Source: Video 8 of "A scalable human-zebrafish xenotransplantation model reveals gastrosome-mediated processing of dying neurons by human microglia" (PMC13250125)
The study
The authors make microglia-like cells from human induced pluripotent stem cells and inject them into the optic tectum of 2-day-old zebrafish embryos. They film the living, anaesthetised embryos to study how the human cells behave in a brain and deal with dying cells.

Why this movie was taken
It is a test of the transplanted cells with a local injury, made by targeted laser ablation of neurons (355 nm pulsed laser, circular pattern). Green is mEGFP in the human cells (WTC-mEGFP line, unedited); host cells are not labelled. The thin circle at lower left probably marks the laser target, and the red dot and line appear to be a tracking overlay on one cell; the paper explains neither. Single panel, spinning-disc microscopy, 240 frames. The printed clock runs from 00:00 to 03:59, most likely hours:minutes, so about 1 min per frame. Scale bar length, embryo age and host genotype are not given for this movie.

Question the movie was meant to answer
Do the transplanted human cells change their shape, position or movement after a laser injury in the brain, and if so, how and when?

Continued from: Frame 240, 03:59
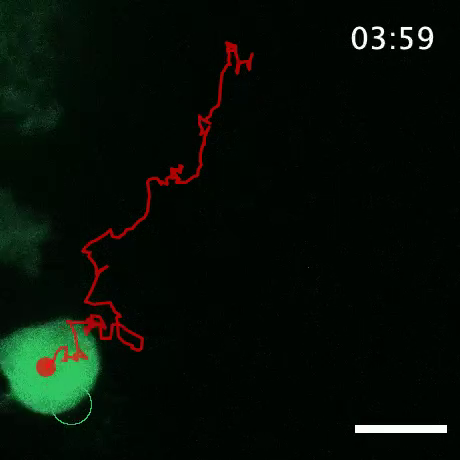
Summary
Microglia are known to sense nucleotides from damaged cells, reach the lesion by actin-driven protrusion and actomyosin contraction, and engulf debris. Here the first event that fits is early: at 00:02–00:03 the lowest human cell reaches the edge of a presumed laser injury in the fish tectum with a process more than a cell diameter long, which is gone by 00:05. The tracked cell then travels to the site from almost four cell diameters away. It lingers until about 00:29, including one step away from the site, then moves in bursts separated by pauses (fastest at 00:37–00:40, then 01:00–01:14, 01:52–01:58 and 02:24–02:27), mostly rounded and with short-lived processes. By 02:41 it lies about one diameter from the site's centre. Its approach then becomes a local cycle: it swings sideways at 02:42–02:50, advances by 02:57, pulls back and rounds up by 03:01, and holds its post until about 03:23, while a thin process enters the site at 03:11–03:13. Its body first crosses the site's edge at 03:33, spreads over nearly all of the site at 03:46, withdraws by 03:55 and covers more than half of it again at 03:59. Neighbours move too, often in other directions, but no other cell body is seen to reach the site. No engulfment is visible.

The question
The movie answers this partly. The tracked cell changes position, movement and shape: it goes from waiting (00:00–00:29) to intermittent travel (00:35–02:41), then to probing and reshaping at the site (03:11–03:59). The frames at 00:00, 01:52, 02:41 and 03:59 show the net approach; 02:27 and 03:46 show polarisation and spreading; 00:03 and 03:11 show processes at the site. Unequal neighbour movements make uniform drift an insufficient explanation. Whether the injury caused this remains open: there is no pre-injury recording or uninjured control, the ablation time is not given, dying neurons are unlabelled, and only one tracked cell body arrives. Travel alone is weak evidence, because in the study's Video 1, where no injury is stated, a transplanted cell moves about three body diameters in 2 h 40 min, and in Video 3 cells keep extending and withdrawing processes most of a diameter long. The stronger evidence here is the heading and the repeated return to one spot, but crowding, local flow and chance remain possible.

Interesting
1. The lowest cell starts less than half as far from the site as the tracked cell and touches its edge with a process at 00:03, then points shorter processes that way several times (for example 00:26–00:40 and 01:51), yet its body is not seen to arrive. It may sense the site but fail to commit, through differences in receptors, health or confinement; the fast early process may also have swung through focus. The cause is uncertain because neighbours leave view. Tracking many cells in 3D, with P2Y12 staining or blockade, would test this.

2. The tracked cell travels mostly rounded, and its processes vanish before or during runs, whereas cells in Videos 1 and 3 are more branched or elongated. Contractile, weakly adherent amoeboid migration is likely; passive pushing may contribute, and rounding could also reflect injury or stress. Actin and myosin reporters, with myosin or Arp2/3 inhibition, could separate these.

3. A foamy neighbour is packed with compartments that exclude mEGFP (02:18, 02:41). They could be phagosomes from earlier uptake, or vacuoles caused by stress or death. I am confident the compartments exist, but not what they contain. Lysosomal dyes, labelled neurons and a death marker would distinguish these, and would also show whether the tracked cell takes up debris.

